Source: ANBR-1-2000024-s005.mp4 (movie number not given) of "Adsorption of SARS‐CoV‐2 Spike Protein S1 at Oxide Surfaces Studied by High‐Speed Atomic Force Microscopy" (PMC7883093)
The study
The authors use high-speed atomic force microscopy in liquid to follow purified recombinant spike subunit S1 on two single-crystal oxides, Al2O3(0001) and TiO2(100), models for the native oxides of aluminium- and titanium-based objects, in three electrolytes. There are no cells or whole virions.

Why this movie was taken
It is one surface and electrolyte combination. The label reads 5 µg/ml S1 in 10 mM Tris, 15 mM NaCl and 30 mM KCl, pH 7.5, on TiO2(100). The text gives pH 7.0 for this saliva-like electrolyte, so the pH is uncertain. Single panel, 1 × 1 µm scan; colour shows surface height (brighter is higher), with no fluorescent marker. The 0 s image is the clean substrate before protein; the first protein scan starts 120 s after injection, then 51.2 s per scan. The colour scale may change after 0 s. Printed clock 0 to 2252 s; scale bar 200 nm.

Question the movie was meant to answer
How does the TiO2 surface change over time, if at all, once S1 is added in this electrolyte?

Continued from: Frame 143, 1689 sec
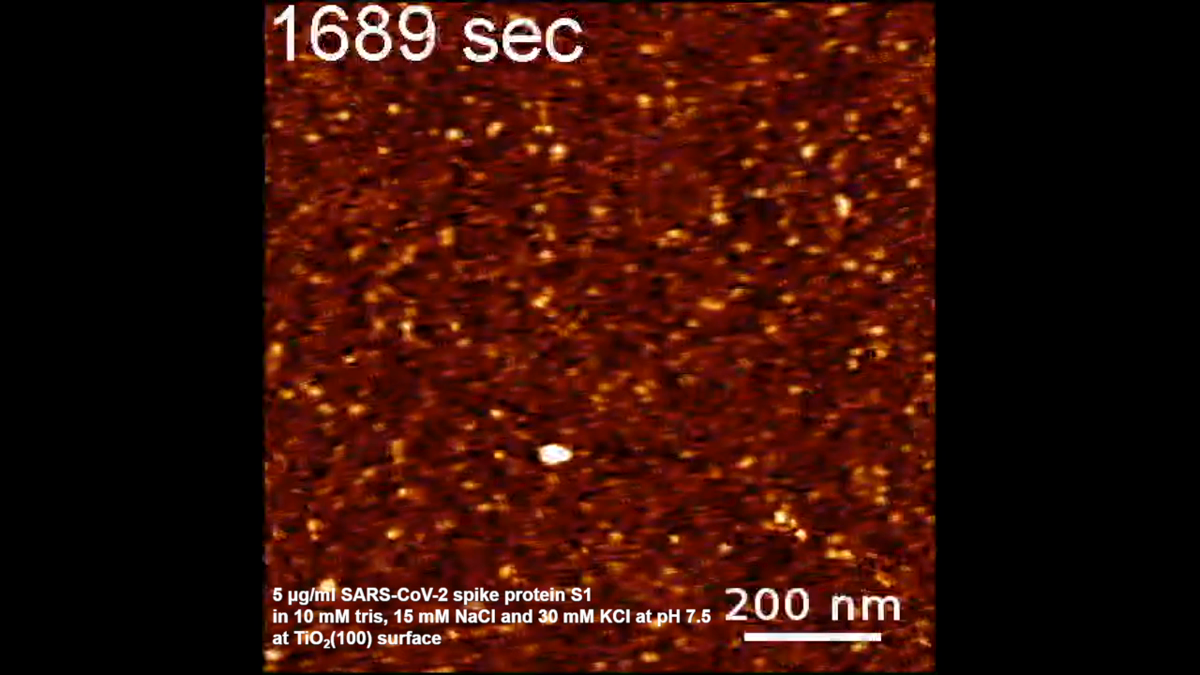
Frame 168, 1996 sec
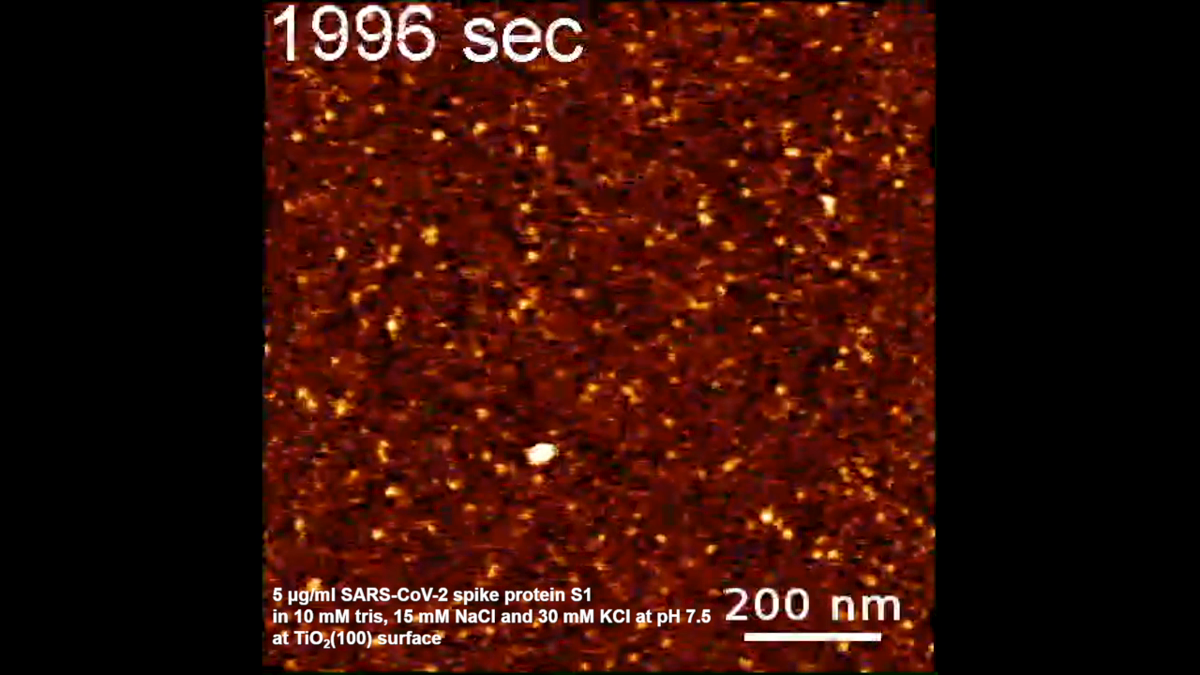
The S1 layer remains firmly anchored to TiO2, with a few probable local gains and still no visible rise in coverage. The largest aggregate and most established mid-sized particles hold their spacing through a shared drift of roughly 20 nm.

About 400 nm from that aggregate, a faint spot became a compact grain by 1894 s and has stayed for three scans. A cluster about 300 nm away broadened over the same period, while a weak spot about 140 nm away became a distinct grain only by 1945 s. S1 binding beside or onto adsorbed protein could explain these, but the video apparently refreshes its picture at 1843 s, so changes seen then may be recovered detail.

A flat, elongated deposit has instead broken into weaker pieces, consistent with partial loss, redistribution or changed contact. The particle that landed by 1484 s persists but looks dimmer, so its attachment seems lasting although its size is uncertain. The grain first seen at 1638 s has kept its full height for about six minutes, which makes it a securely bound addition.

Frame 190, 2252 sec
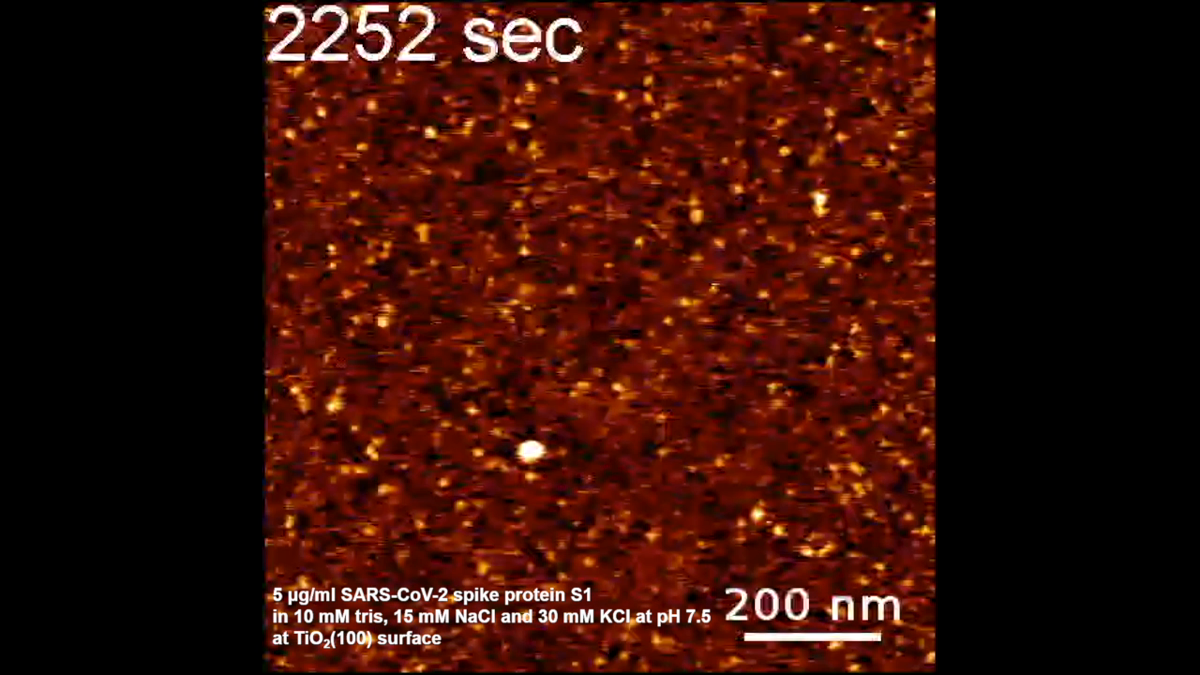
The S1 layer ends the recording still anchored to TiO2, with no rise in coverage after nearly 37 minutes of scanning. The two-particle group about 330 nm from the largest aggregate and most tall particles keep their spacing through a shared drift of roughly 15 nm. The particle that landed at 358 s is still in place, though lower. The fine layer also holds: its grain pattern at 2048 s is partly repeated at 2252 s once drift is allowed for, so many small grains are attached as well.

The largest aggregate is now a compact oval about 35 nm long. It has not regained the extended end seen until about 1126 s, so loss of a joined unit is likely. A small grain that appeared by 2150 s is lower but still present. Two grains near the aggregate formed a bar at 2048 s and look separate at 2252 s; since those are the refreshed pictures, nothing between them times the change.

Distinct tall grains number about 370 per square micrometre, against about 940 at 204 s. Gaps are shallower too, so flattening, loss, filling of gaps or a blunter tip could each contribute. Overall, the movie suggests rapid early adsorption, then sparse local change and slowly fading relief. Scarce sites, repulsion between adsorbed molecules or depleted solution could each limit further binding.

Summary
The system is purified S1, the receptor-binding half of spike, meeting TiO2 in a saliva-like electrolyte. Molecules reach the oxide by diffusion and are probably held by modest electrostatic attraction plus short-range contacts. The bare oxide at 0 s had only faint undulations. By the first protein scan (51 s on the clock, begun about two minutes after injection), S1 had apparently formed a dense but incomplete layer of 10–20 nm grains with scattered taller clusters.

From 102 s to 2252 s the largest aggregate and many taller particles kept their relative spacing through shared drift, so they were anchored rather than diffusing. The fine layer was largely anchored too: its pattern stays partly recognisable over successive intervals of about 200 s, and faintly from the first protein scan to the last. Turnover was local. Compact particles probably landed near 358, 460, 512, 716, 768, 1484 and 1638 s, and several stayed for many scans. Others left: one lasted three scans (gone by 870 s), one about eight minutes (gone by 1024 s), and a long-held one vanished at 1228 s. Texture jumps every fourth scan, such as those at 1024, 1228 and 2252 s, come from the video refreshing its stored picture, and report nothing about protein. No continuous film or stacked second layer became visible.

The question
The movie answers this partly. TiO2 changes rapidly from nearly bare to densely decorated between 0 and 51 s, then shows no rise in coverage. Instead its relief fades: distinct tall grains fall from about 940 to 370 per square micrometre between 204 and 2252 s, mostly before about 1000 s, and gaps become shallower. The other two electrolytes on TiO2 show the same fading, whereas on Al2O3 in this electrolyte grains roughly double over the same period. Fast binding on TiO2 and slower accumulation on Al2O3 therefore look like properties of the surfaces. The fading could mean flattening, filled gaps, loss, a blunter tip or a changed height scale, so desorption is not shown. The initial approach to this state falls before the first scan. Without protein-free scans over the same period or chemical labelling, grains are identified as S1 by inference, and a true plateau remains unproven.

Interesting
First, attachment seems uneven: some particles last over half an hour, while others leave after minutes or flicker. Orientation, partial unfolding or oxide defects could set binding strength. I am fairly confident of the difference, not its cause. In other work, the spike receptor-binding domain adsorbed almost irreversibly to silica at pH 3.5 (PMC9604293). Varying imaging force, rinsing with protein-free buffer and force spectroscopy would test the present case.

Second, recognisable late arrivals are compact particles of about 15–25 nm, some beside existing protein. S1 might cluster in solution or be recruited by adsorbed S1; the receptor-binding domain formed aggregates averaging 18 nm at pH 7.4 in other work (PMC9604293). Confidence is low, because single arrivals may be missed and the tip can move material. Light scattering before injection and spatial statistics of arrivals, compared with random landing, would help.

Third, the largest aggregate gained and then lost an extended end. It was about 38 nm long at 102 s, 63 nm at 256 s, still near 53 nm at 1126 s, about 40 nm by 1280–1433 s and 35 nm at the end, while its width changed little. A neighbouring unit probably joined early and detached later. Confidence is moderate, because the tip could have removed it. Calibrated heights, a fresh tip and a previously unscanned area would test this and the general fading.

